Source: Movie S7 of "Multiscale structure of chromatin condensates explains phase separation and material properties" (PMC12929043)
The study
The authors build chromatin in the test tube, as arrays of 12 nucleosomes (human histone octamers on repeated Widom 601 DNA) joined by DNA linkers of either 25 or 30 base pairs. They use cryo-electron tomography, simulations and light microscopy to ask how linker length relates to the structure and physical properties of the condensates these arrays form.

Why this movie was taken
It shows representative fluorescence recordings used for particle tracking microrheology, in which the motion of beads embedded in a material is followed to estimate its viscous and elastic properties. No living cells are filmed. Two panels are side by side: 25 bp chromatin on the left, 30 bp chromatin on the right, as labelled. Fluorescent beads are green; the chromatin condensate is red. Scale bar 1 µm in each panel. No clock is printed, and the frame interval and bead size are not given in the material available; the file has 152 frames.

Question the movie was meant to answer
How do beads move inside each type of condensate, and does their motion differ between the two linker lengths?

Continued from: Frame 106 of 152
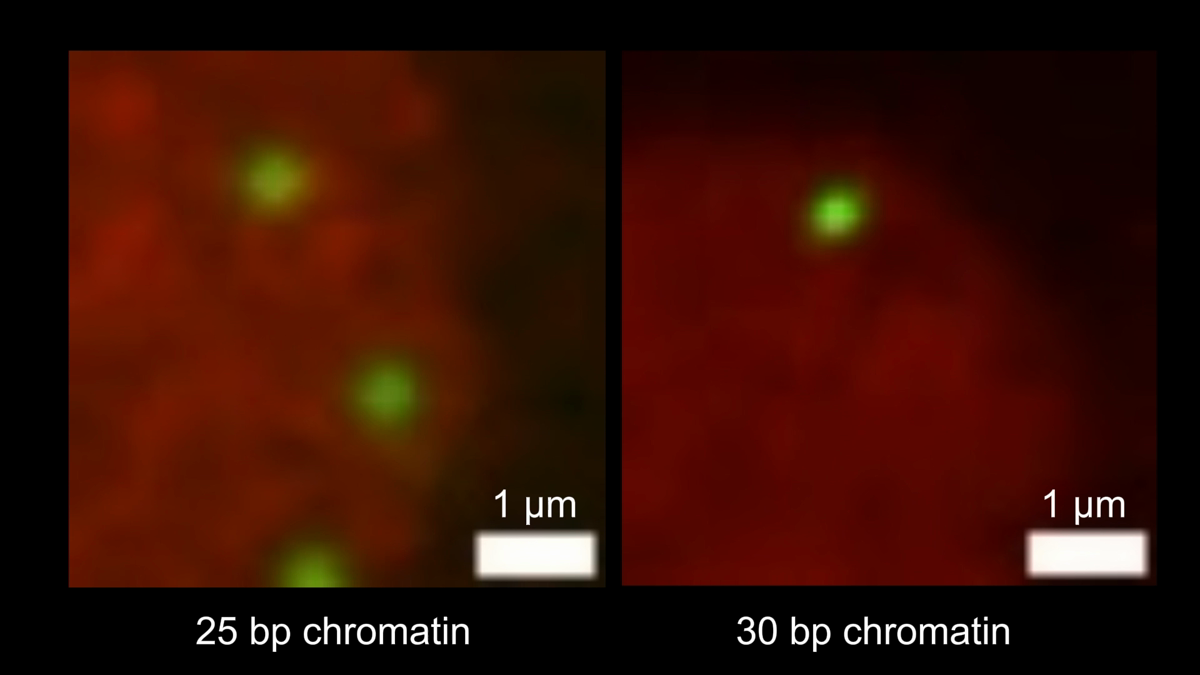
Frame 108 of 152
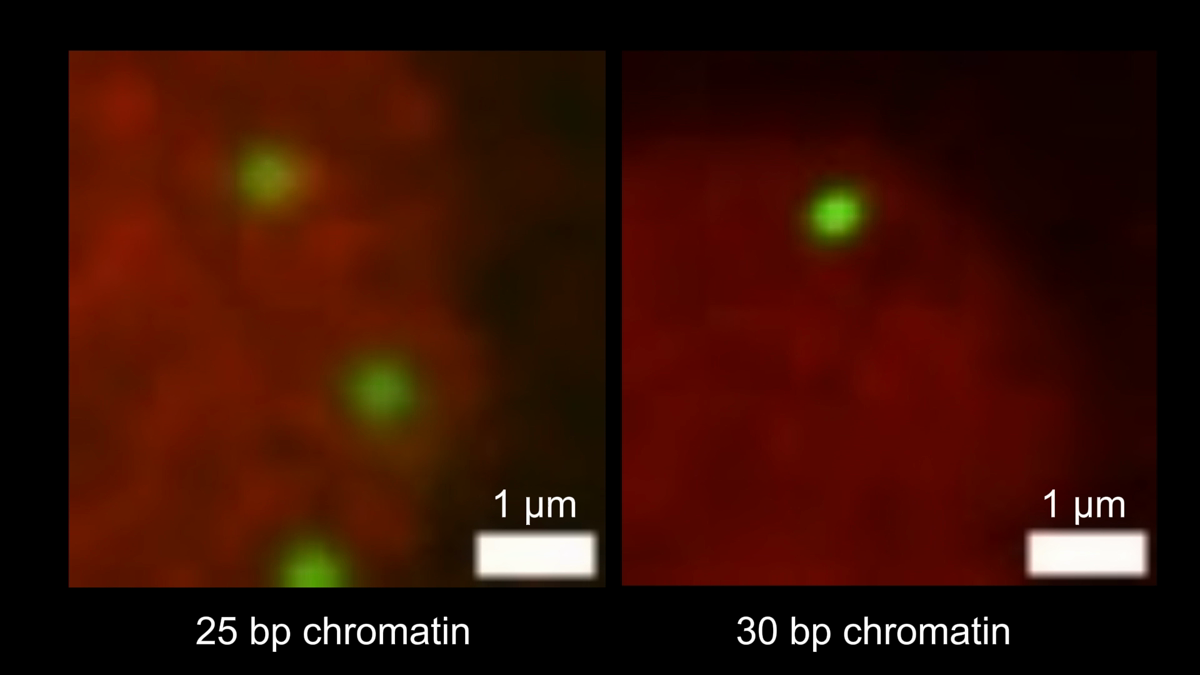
The 25 bp network keeps its two whole beads in formation while they jump together about 60-70 nm, mainly away from the condensate edge, over just two frames. Both end frames lie at opposite extremes of the shared shake, and the spacing of the whole beads changes by less than 10 nm, so the array contacts between them show no measurable yielding. Such a quick, shared reversal again points to stage or image vibration. The cut-off bead appears to follow by less, as it did before. Part of this probably comes from its hidden half, and the difference is too uncertain to read as rotation or strain of the region.

The 30 bp network holds its bead in place, with any shift within the jitter, extending the pause. Two frames are too few to tell slow diffusion from elastic caging. Because the larger displacement here is the shared one in 25 bp chromatin, raw bead movement cannot rank the two materials.

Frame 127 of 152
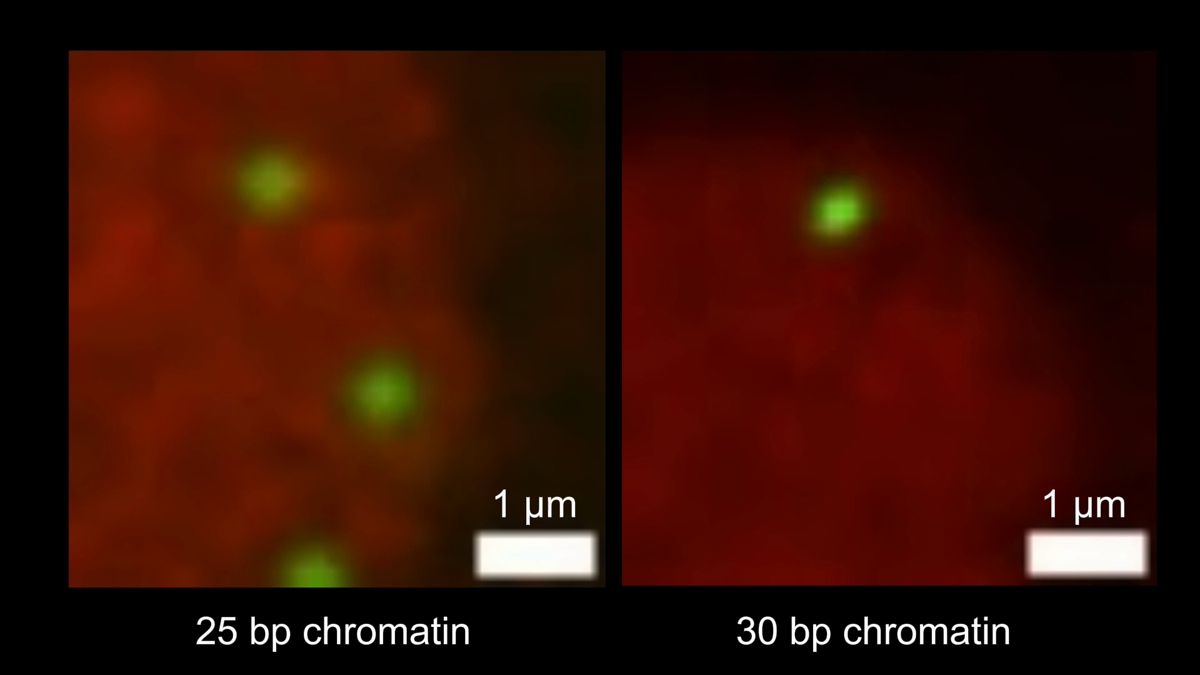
The 25 bp network again carries its beads together rather than letting them wander apart. They jump back and forth by up to 35-40 nm either way, mainly toward and away from the condensate edge, and averaged over this shake they lie within about 10 nm of where they began. The spacing of the whole beads stays within about 25 nm of its mean, with no trend. Contacts between arrays therefore show no measurable yielding. Successive jumps are almost independent of each other, which fits stage or image vibration rather than a slow elastic sway.

The 30 bp network lets its bead hover within some 20-30 nm for most of the interval, then the bead moves roughly 30-40 nm outward toward the rim, near the end. This ends the pause and stands somewhat above the jitter. It is compatible with thermal diffusion through exchanging contacts, elastic recovery or unrecognized sample drift, so it adds little evidence for greater fluidity.

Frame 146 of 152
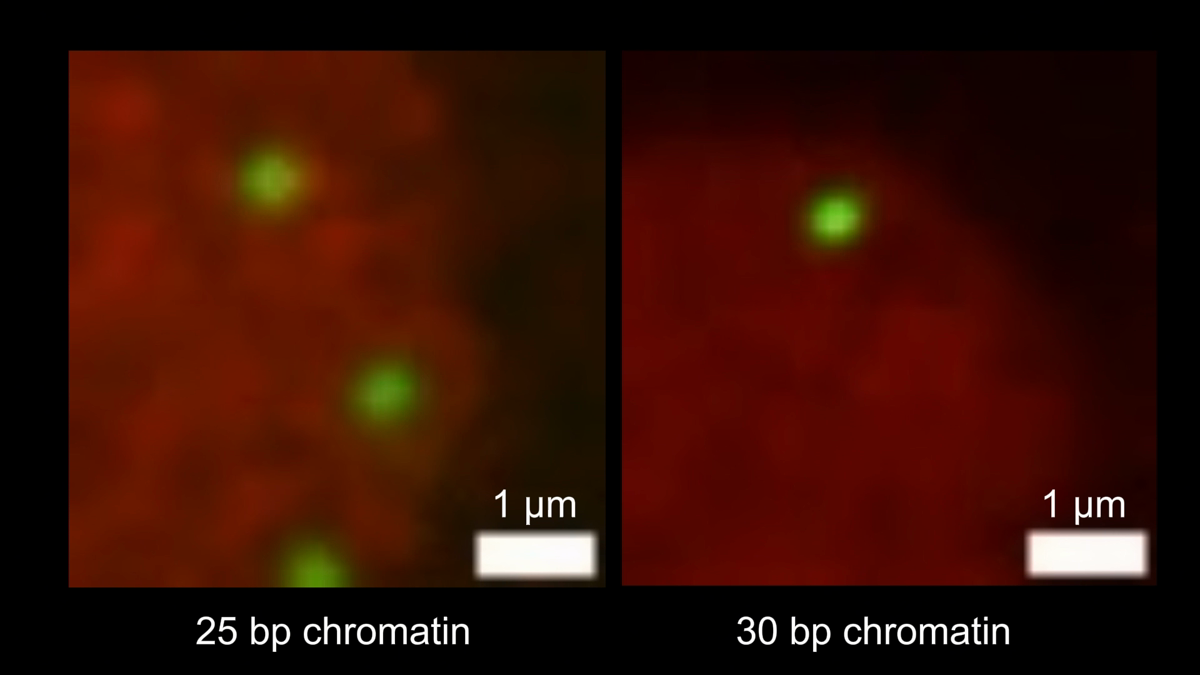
The 30 bp network lets its bead move inward again, about 60 nm away from the rim. Most of that comes in the first half to two thirds of the interval, and the bead then holds position. Its brightness hardly changes between the two ends, so a focus change is unlikely to explain the move. This cancels the last outward move and more. Inward, outward and inward again, the path now looks more like thermally driven wandering than the one-way yielding I first favoured. Array contacts that exchange slowly would allow this; a soft elastic cage that pulls the bead back would have to be wide, because the bead has ranged over well more than 100 nm.

The 25 bp network keeps its whole beads in formation through the same 20-30 nm shared shake as before, and their spacing shows no trend. Confinement therefore looks tighter in 25 bp chromatin, but the comparison rests on one 30 bp bead near a boundary, and undetected sample drift there remains possible.

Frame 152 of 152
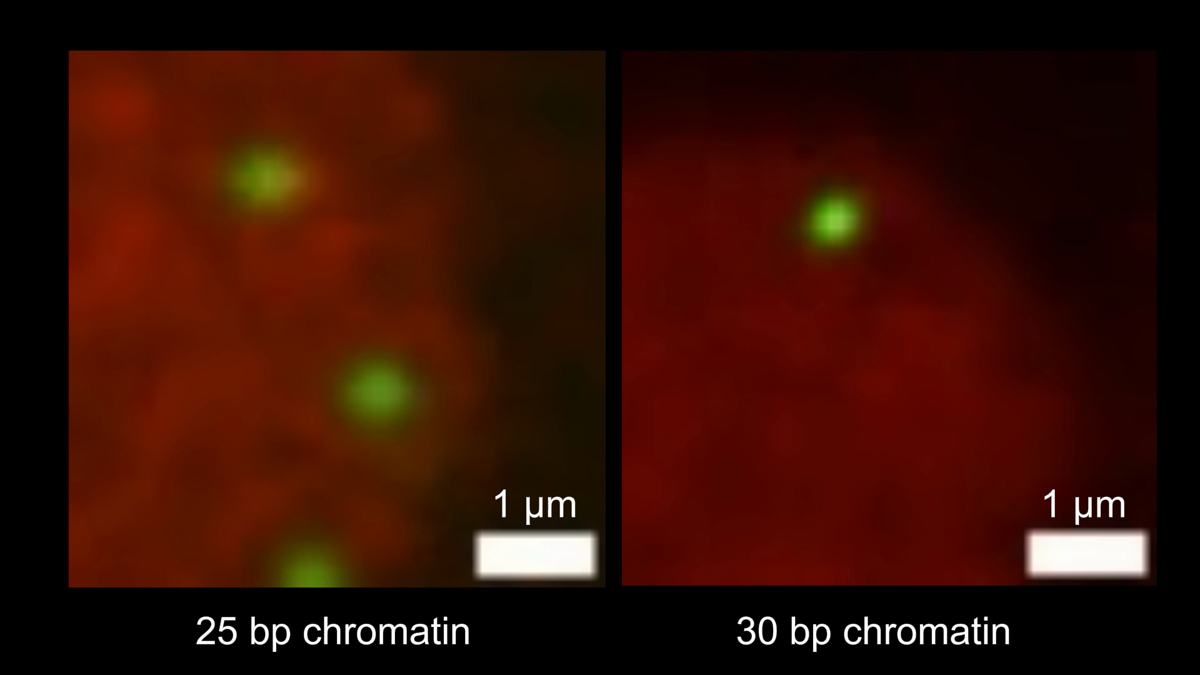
The 25 bp network keeps its two whole beads in formation to the end. They jump together away from the condensate edge, come back, and lean away again in the last three frames, by up to about 40 nm, with spacing within about 10-15 nm of its mean. Array contacts again show no measurable yielding, and shared stage or image movement remains the likeliest cause.

The 30 bp network keeps its bead within the jitter, about 20 nm from where it was, so the last inward move has neither clearly continued nor reversed.

Across the recording, the 25 bp beads shook in formation and gained almost nothing, while the 30 bp bead wandered in and out over nearly 200 nm and ends about 155 nm from its start. Its mean squared displacement keeps rising with the time allowed, as in diffusion, whereas the 25 bp spacing shows no growth. This is compatible with looser confinement by 30 bp contacts; in other work, 25 bp arrays stack face to face between fibers and exchange more slowly, while 30 bp arrays stack mostly within themselves [PMC12238351]. With one rim-side bead and uncorrected drift, this movie alone cannot establish it or give viscosity and elasticity.

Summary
Chromatin condensates hold together through many weak contacts between nucleosome arrays. From other work, histone tails, above all the H4 basic patch, bridge to DNA and the acidic patch of other nucleosomes [PMC13642264]. Thermal collisions push the beads, and the lifetime and connectivity of these contacts limit how far each one travels. Both materials were already condensed at frame 1. The chromatin image is probably a still picture, since it does not share even the shake of the beads, so it cannot show flow, mixing or edge movement.

In 30 bp chromatin, the single bead moved inward from the rim until about frame 80, fastest over frames 58-64 and reaching nearly 200 nm from its start. It came back along the rim and outward until about frame 106, paused, and moved inward once more between frames 127 and 146. Its net displacement was about 155 nm.

In 25 bp chromatin, the beads shook together by 20-40 nm from frame to frame throughout, probably through stage or image vibration. Averaged over this, the two whole beads ended only about 25 nm from their starts, and their spacing of about 2.2 µm held to about 10 nm. They slowly brightened by about 45% while the cut-off bead dimmed by about a third, which suggests slow drift in depth.

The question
The movie answers partly. The 25 bp network confines its beads: motion between the two whole beads, per bead, stays at a mean squared value of about 240-310 nm² whether they are given 1 or 80 frames, which is about the noise level. The 30 bp network lets its bead wander: its mean squared displacement rises from about 350 nm² over one frame to 1,700 over 10 and 6,600 over 40, nearly in proportion to time, with no sign of a cage. Even without subtracting the shake, the 25 bp beads reach only about 600 nm² over 40 frames.

This suggests looser confinement in 30 bp chromatin. It agrees with photobleaching recovery that becomes about threefold faster as linkers grow from 25 to 29 bp, and with simulations in which 25 bp arrays stack between fibers and 30 bp arrays within them [PMC12238351]. However, it rests on one bead near a boundary, whose drift cannot be subtracted. Frame timing and bead size are unknown, so these frames cannot give viscosity or elasticity.

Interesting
1. The 25 bp condensate has an uneven edge and patchy interior, whereas the 30 bp one has a smoother, rounded edge. Simulations give 25 bp chromatin the higher surface tension but slower rearrangement [PMC13642264], so slow contacts, rather than weak tension, may arrest its rounding. Confidence: moderate for the appearance, low for the cause, since labelling and focus may differ. Test: droplet fusion and photobleaching at matched ages.

2. The 25 bp beads shake in step across more than two micrometres, with almost no memory from one frame to the next, so vibration is likelier than an elastic sway. Two beads come into focus as a third leaves it, so the condensate or focal plane probably drifts in depth. Confidence: moderate for vibration, low for what drifts. Test: glass-fixed reference beads with two-point, three-dimensional microrheology.

3. The 30 bp bead changes direction but ends deeper inside. The rim may have different array packing, or favour beads entering the bulk; chance alone could also explain it, since a diffusing bead often ends this far from its start. Confidence: low. Test: three-dimensional tracking of many beads at different depths, with varied bead coatings and both linkers.

